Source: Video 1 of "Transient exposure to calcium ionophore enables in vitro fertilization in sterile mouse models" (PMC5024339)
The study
The authors take sperm from the cauda epididymis of knockout mice lacking single signalling genes, expose them for 10 min to the calcium ionophore A23187 or to solvent only, wash it out, and test motility and fertilization in vitro.

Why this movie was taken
It is the untreated (no ionophore) member of a pair; the other movie shows ionophore-treated sperm of the same genotype. The sperm lack CatSper1, part of a sperm-specific calcium channel. Controls got DMSO, two washes, then about 1 h 20 min in capacitating (TYH) medium; the exact filming time is not stated. Transmitted light, single panel, no fluorescent marker. Sperm are in a 100 µm deep chamber at 37 °C, filmed with a 20x objective on an inverted microscope. Recordings are stated to last 15 s; no clock or scale bar is visible in the first and last frames.

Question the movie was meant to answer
How do CatSper1 knockout sperm move without ionophore: how many move, and what are their flagellar beat and swimming path like?

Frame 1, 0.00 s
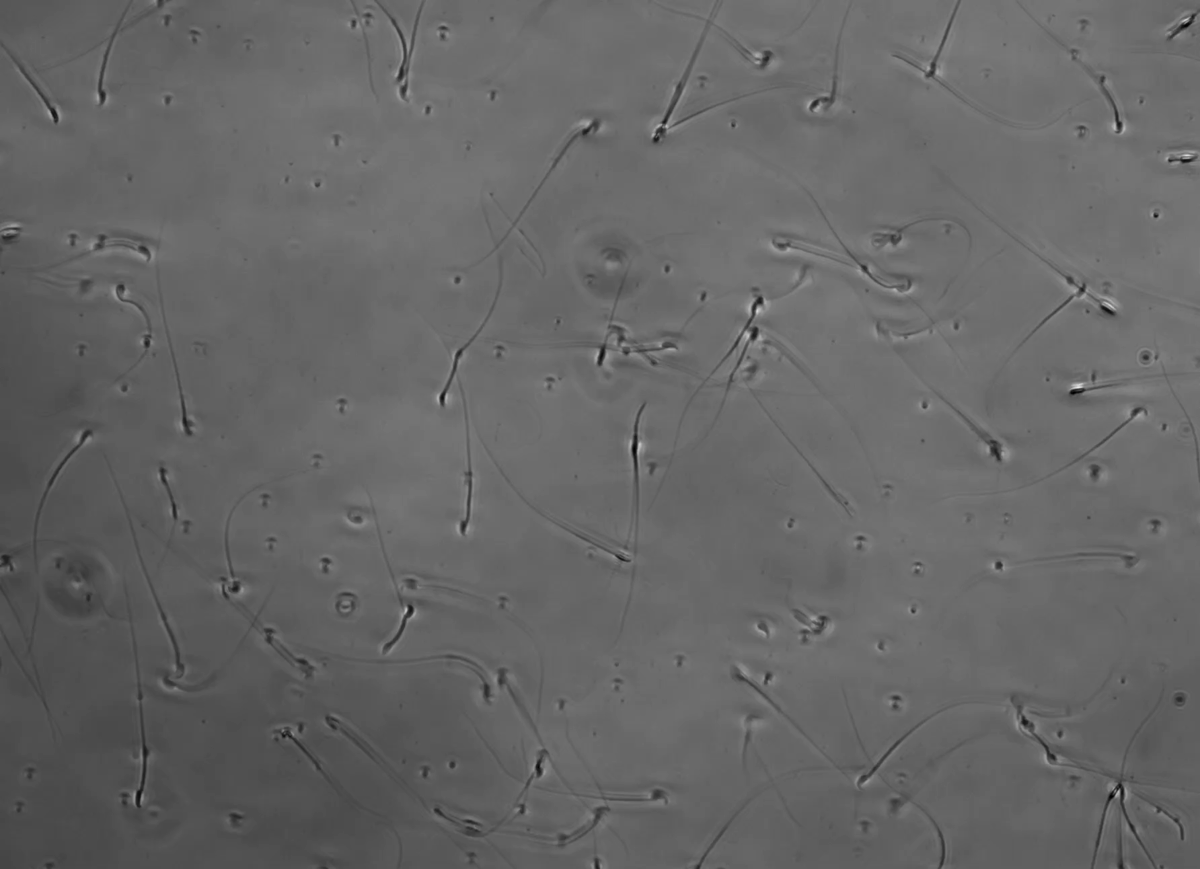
These are mouse sperm from the cauda epididymis, each a single cell built to swim. A hooked head carries the DNA and acrosome, a thicker midpiece packs mitochondria around the axoneme, and a long, thin principal piece follows. Dynein motors burn ATP to slide the axonemal microtubules and bend the flagellum. In normal sperm, bicarbonate-stimulated cAMP and PKA signalling drives the beat. During capacitation, alkalinisation opens CatSper in the principal piece, and the Ca2+ that enters produces hyperactivation: deep, asymmetric bends that help sperm leave the oviduct wall and penetrate the zona pellucida.

These cells lack CatSper1, and without it the channel does not form. From other work, such sperm can swim at first, but they fail to hyperactivate and lose motility over time. This solvent-only sample sets the baseline against which an imposed Ca2+ rise will be judged.

Dozens of sperm are present, most of them single or crossing, with a few gathered head to head at one edge. Many flagella are straight or gently curved, while some are hooked or folded back sharply. Faint, smeared tails could be beating or simply lie out of focus in the deep chamber. One instant cannot separate a beating bend from a fixed one, so motility remains open.

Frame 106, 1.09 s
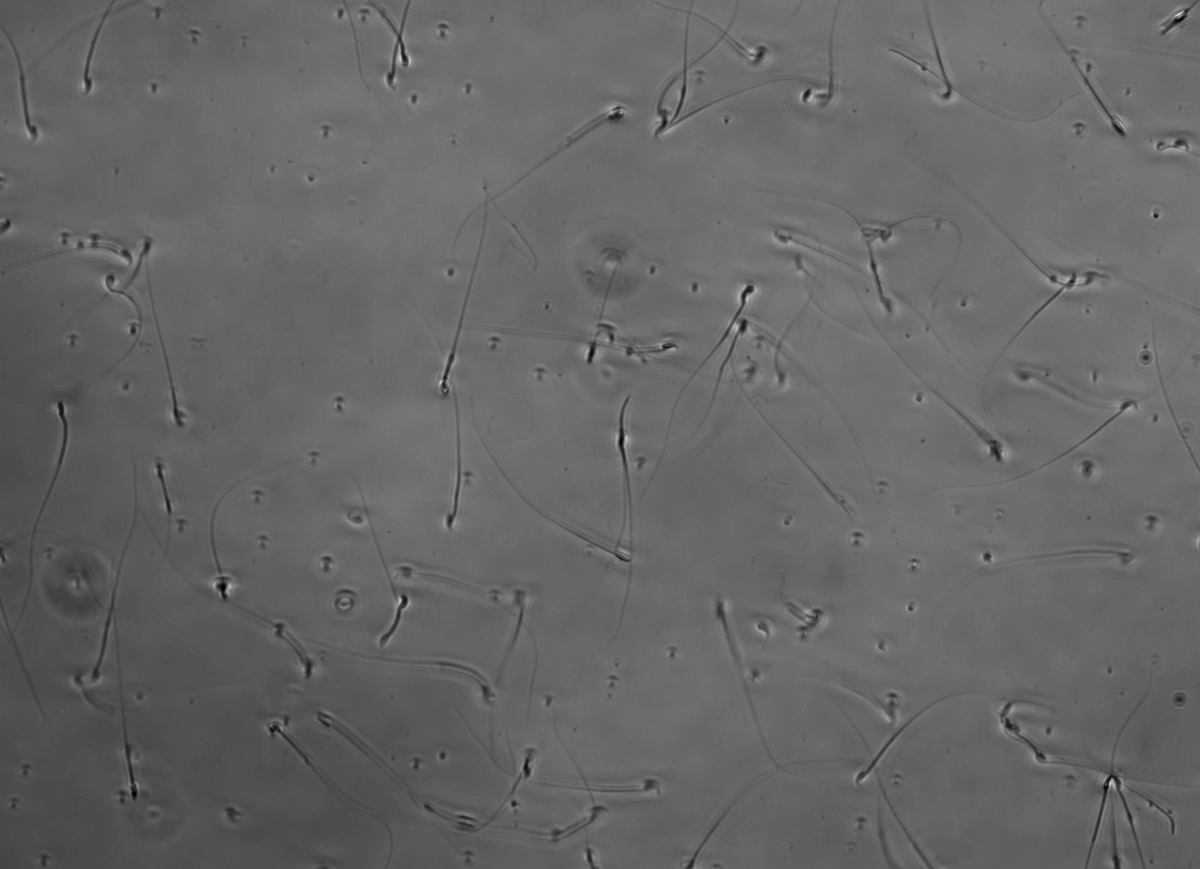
Motility is present but partial: a minority of these CatSper1-null sperm are actively bending, and at least two already swim, while most keep their shape and are either stationary or carried slightly along with the debris, which is passive drift. A blurred sperm near the bottom covers more than two midpiece lengths on a curving path, and another below the centre moves head-first by about one and a half, several times the drift. One sperm on the right swings its head from side to side, its midpiece curving and straightening, yet gains only a fraction of its own length in about a second.

In these cells dynein is still being fuelled and regulated, so beating persists without CatSper Ca2+ entry, presumably through the bicarbonate–cAMP–PKA pathway: in other work bicarbonate still speeds the beat of CatSper1-null sperm (PMC2729922). The still cells could be short of ATP, damaged or dead, or stuck to the glass; the movie cannot tell these apart.

Several bends left open earlier now look fixed: the looped tail near the swinging cells holds its curve throughout. Some midpiece bends are marked, but sampling is too sparse to measure beat frequency or to judge hyperactivation.

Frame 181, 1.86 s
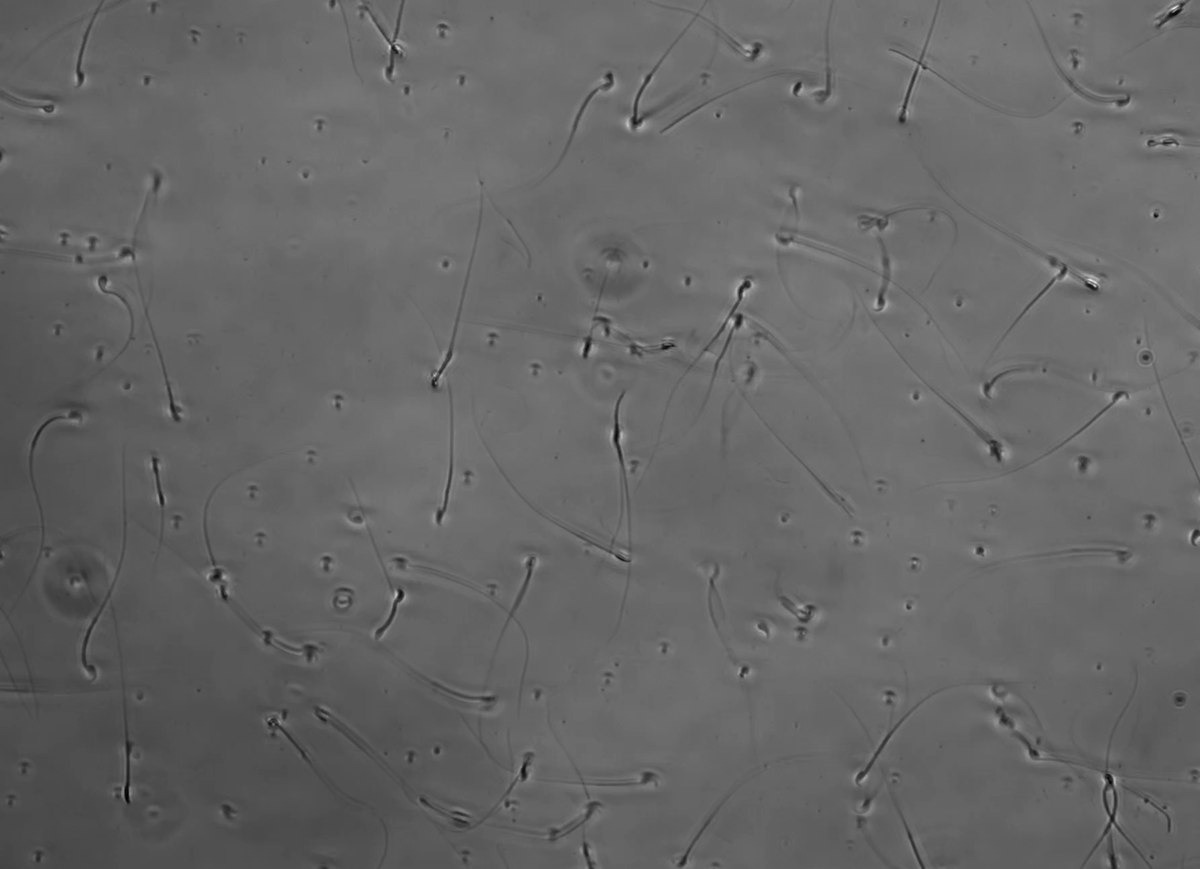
Beating continues, and its waveform is clearer: bends in the active CatSper1-null cells form and then reverse, so dynein activity must be switching between opposite sides of the axoneme without CatSper Ca2+ entry. The sperm beside the fixed, looped tail swings its head outward, curves its midpiece and is back near its starting position by the end, with almost no net progress. Its head moves freely, so its tail may be held on the glass, or its beat may simply be weak.

Other cells do travel. One neighbour slides its head past a stationary cell by perhaps a third of its length, a sperm at the upper left sets off head-first by about a midpiece length, and the swimmer near the bottom follows its curve for more than two. A bend to nearly a right angle in one cell at the left cannot establish hyperactivation, which requires sustained, asymmetric beating, and these frames could miss faster beats.

At least a dozen cells are flexing, more than my earlier examples suggested, although many others remain rigid. The mutation therefore leaves basic axonemal beating intact in these cells, and some of them swim.

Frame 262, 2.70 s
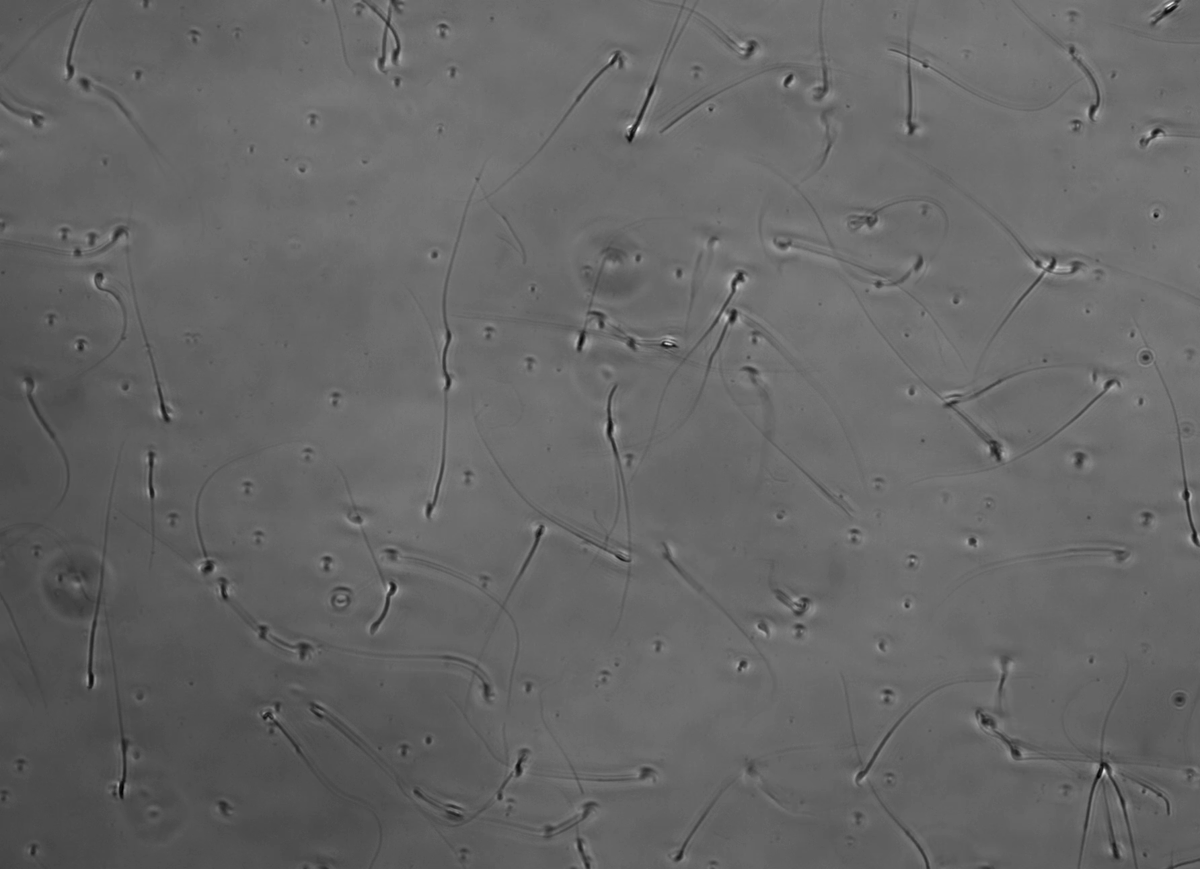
Some of these CatSper1-null sperm keep turning beating into real forward swimming. A sperm at the upper left advances steadily head-first by more than half its visible length, and the one near the bottom crosses a comparable distance along its curving path, both far exceeding the slight drift shared by still cells and debris. A third, toward the upper right, hooks its midpiece, straightens and moves ahead.

Others beat with little gain. The sperm beside the stationary, head-down cell alternates between an arch and an S-shape while its head creeps forward, and a neighbour sweeps its head through a wide arc. Bends on both sides and directed paths fit an activated rather than hyperactivated beat, probably sustained by cAMP–PKA signalling and ATP supply, though beats between samples could be missed. Adhesion or weaker force could separate beaters from swimmers. Many cells stay rigid, so this population is mixed rather than uniformly immotile.

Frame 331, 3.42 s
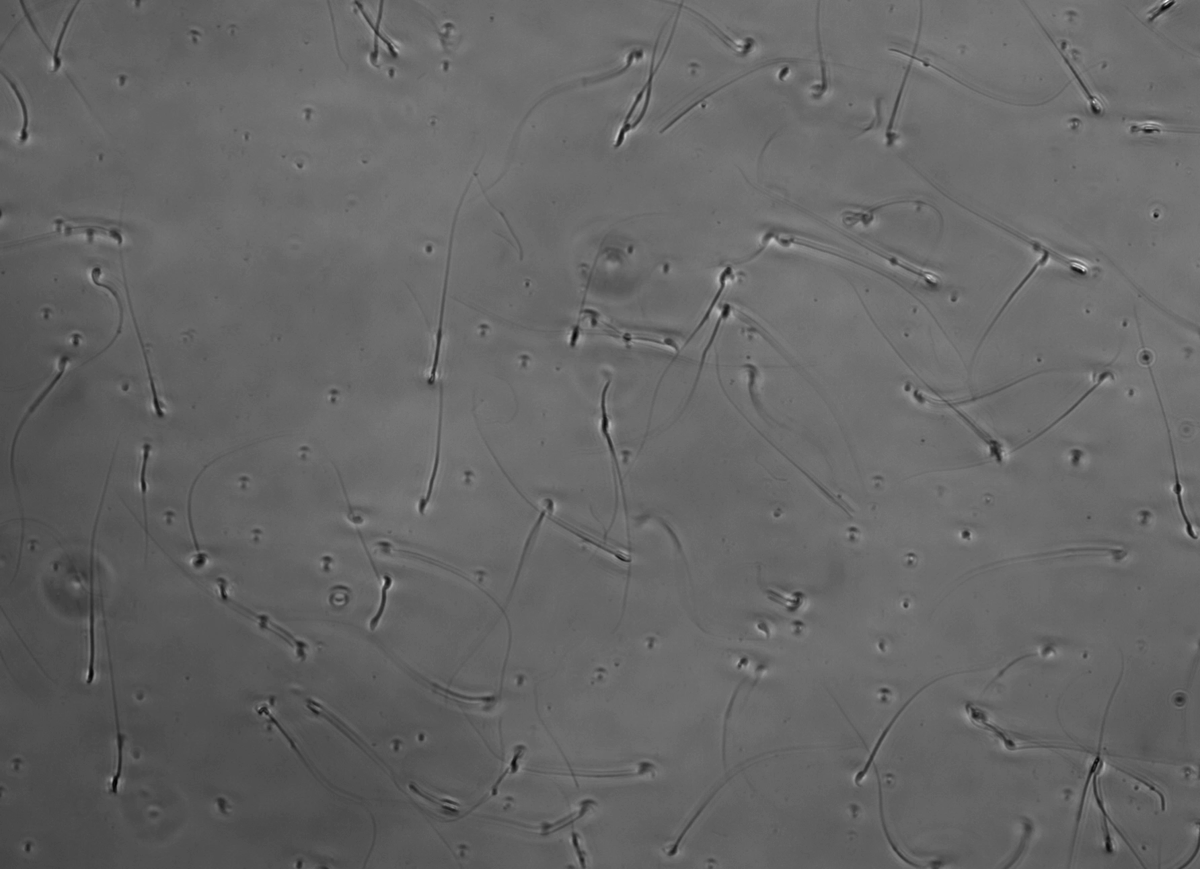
The active CatSper1-null sperm go on bending both ways, and several keep swimming. Below the fixed, looped tail, one cell hooks its midpiece to one side, then to the other within about a quarter second, and finally straightens, yet its head shifts little. The axoneme can therefore make deep bends of opposite sign without CatSper Ca2+ entry, as if dynein activity switches sides; a lone deep bend is not hyperactivation. The beat could be faster than I can sample, so the apparent pause in the bend may not be real.

Progress elsewhere is genuine: the upper-left swimmer continues head-first past a stationary neighbour, and one near the bottom heads toward the centre by perhaps a third of its length. Near the centre, a blurred sperm swings round and sharpens, so it is probably moving in depth, and some faint cells are evidently live. The rigid majority is unchanged.

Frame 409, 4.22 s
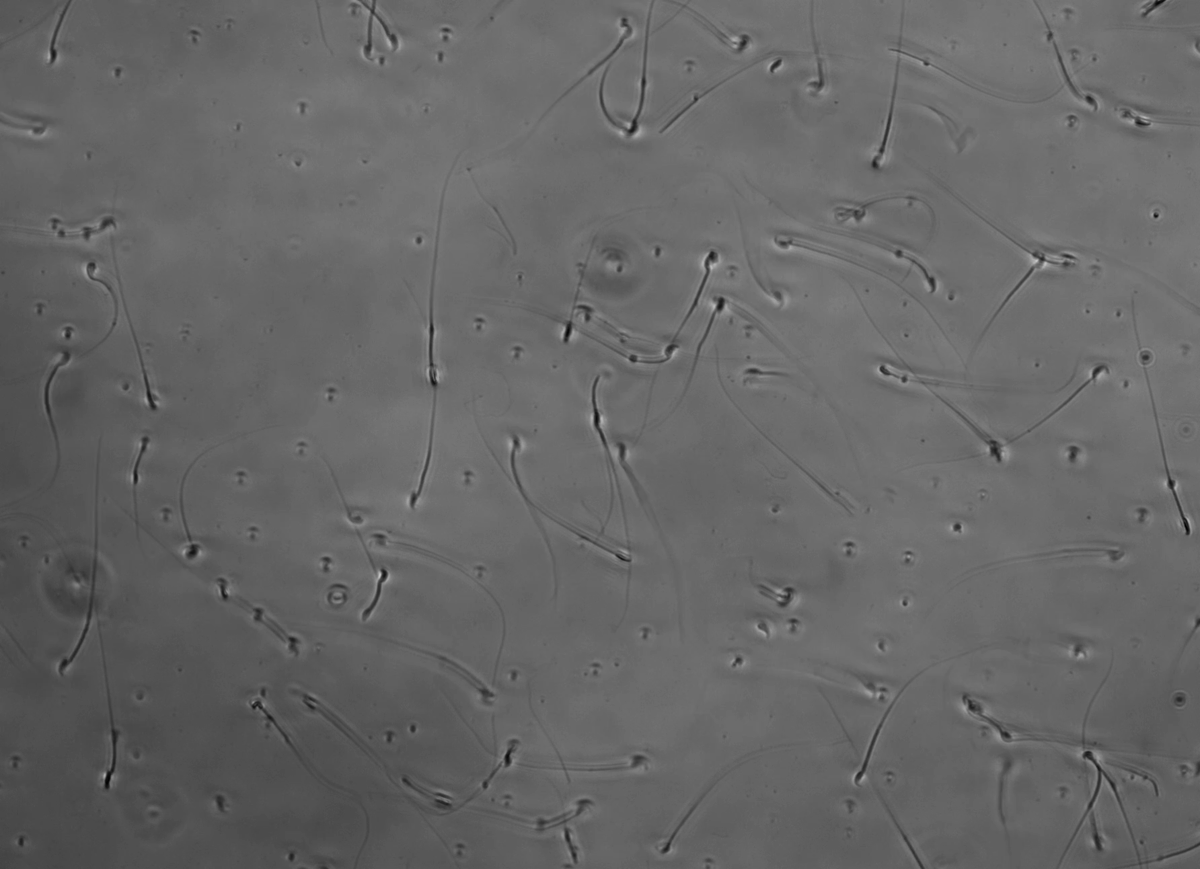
Active CatSper1-null sperm keep converting alternating bends into progress, and swimming is not confined to the edges. The once-blurred central sperm, suspected of moving in depth, sharpens and advances head-first by about a third of its visible length, while its neighbour reverses its curve and gains a similar distance. Lower down, the faint curving swimmer comes right round to where it was at about 1 s, closing a circle some three and a half midpiece lengths across. In wild-type mouse sperm, such circles arise when an asymmetric beat drives a cell that is not rolling (PMC4354980), which probably applies here.

One central cell instead bends its midpiece progressively from a shallow arch into an opposite, cup-shaped curve over about half a second, with little advance. This could be a genuinely slow beat, perhaps from limited ATP or weak dynein activation, or from drag on a held tail; faster beats could also be missed between frames. A cell at the upper edge curls deeply too, but a single deep bend still does not show hyperactivation.

Roughly twenty sperm change shape here, a minority of the several dozen in view.

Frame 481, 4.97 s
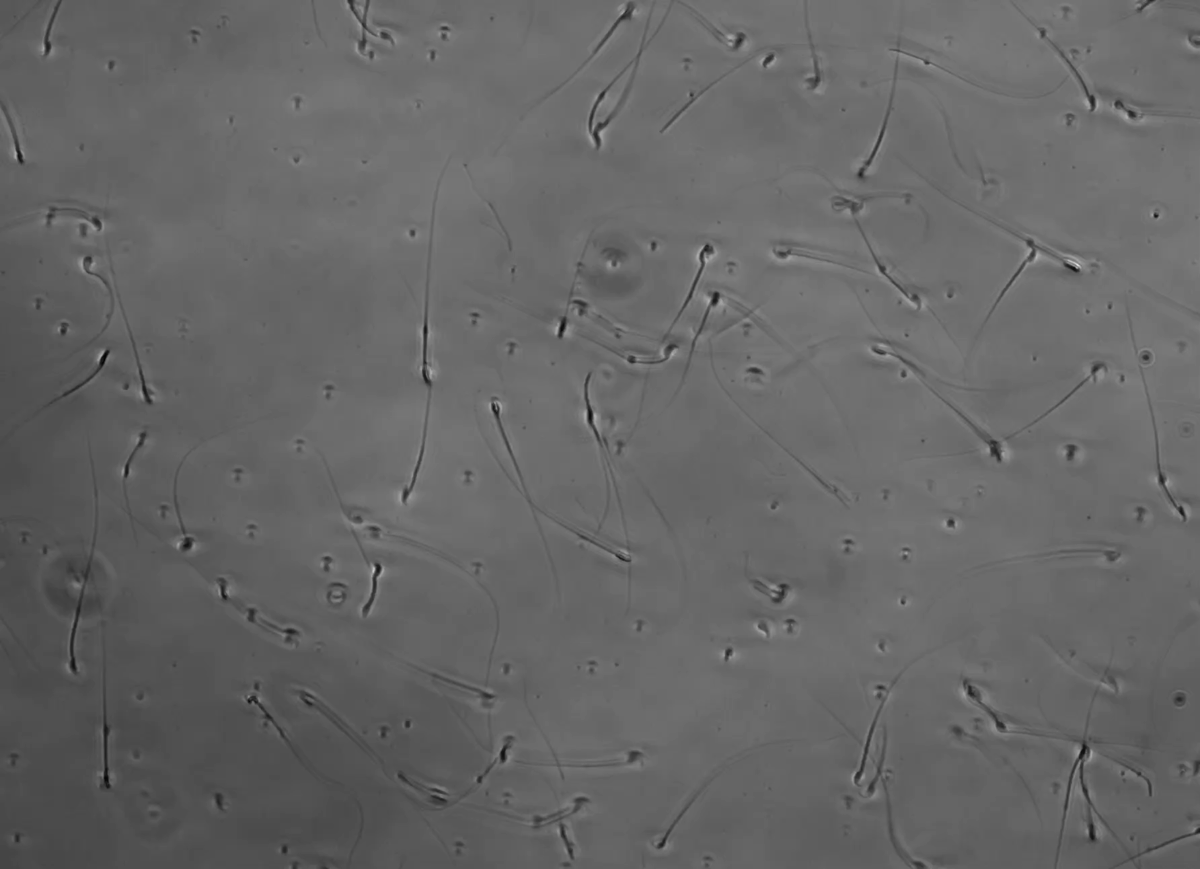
Several active CatSper1-null sperm now reverse their bends in an orderly way, though their true beat rate stays open. Near the centre, beside the stationary cell, one sperm hooks its midpiece more tightly, straightens, hooks the opposite way, then straightens again within three-quarters of a second, gaining almost nothing. The neighbour just below hooks, straightens and hooks again over about half a second while its head gains little. Such a pace could reflect modest dynein activation, low ATP or drag on a held tail. But mouse sperm activated by bicarbonate beat almost nine times a second in other work (PMC4354980), and with only about twelve distinct images a second here, such a beat could look smooth and slow.

At the left, another sperm arches and straightens, turning its head to a new heading. These cells spend their bends on turning in place, whereas a faint central sperm swings its tail across and passes over a stationary neighbour. The central cell that formed a cup simply holds it, a fixed bend rather than a beat. No beating cell here shows sustained one-sided bending, so hyperactivation remains unsupported. Many others still hold their shape.

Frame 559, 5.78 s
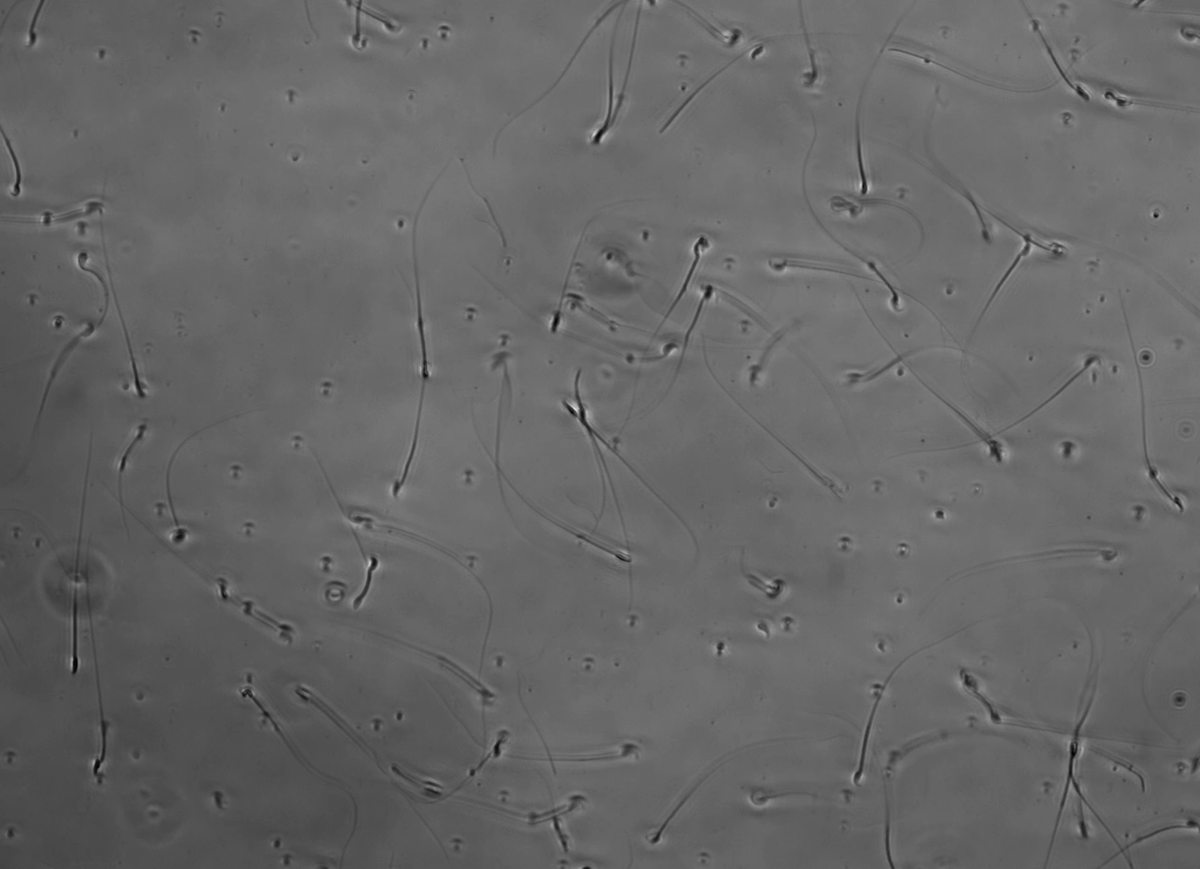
Neighbouring CatSper1-null sperm are turning similar axonemal bending into very different movement. The cell below the fixed, looped tail deepens its midpiece into a cup over about half a second, then flattens and reverses into an arch, while its head stays near the same place. Just below it, another sperm alternates curves more quickly and creeps forward. Both switch bend direction, so neither holds the sustained one-sided bend expected of hyperactivation.

A central cell near them keeps the cup it formed at about 4 s, unchanged for nearly two seconds. That is a held bend, as if dynein force or a passive set were locked to one side, and too steady to be a beat caught at one phase by chance.

Travel is secure. A blurred sperm at the upper right sharpens as it advances head-first, probably also changing depth, and the faint central swimmer carries its head across its stationary neighbour. The circling cell near the bottom is well round its second lap. Fuel and dynein activity therefore still support swimming in some cells; adhesion may limit others. Many remain fixed.

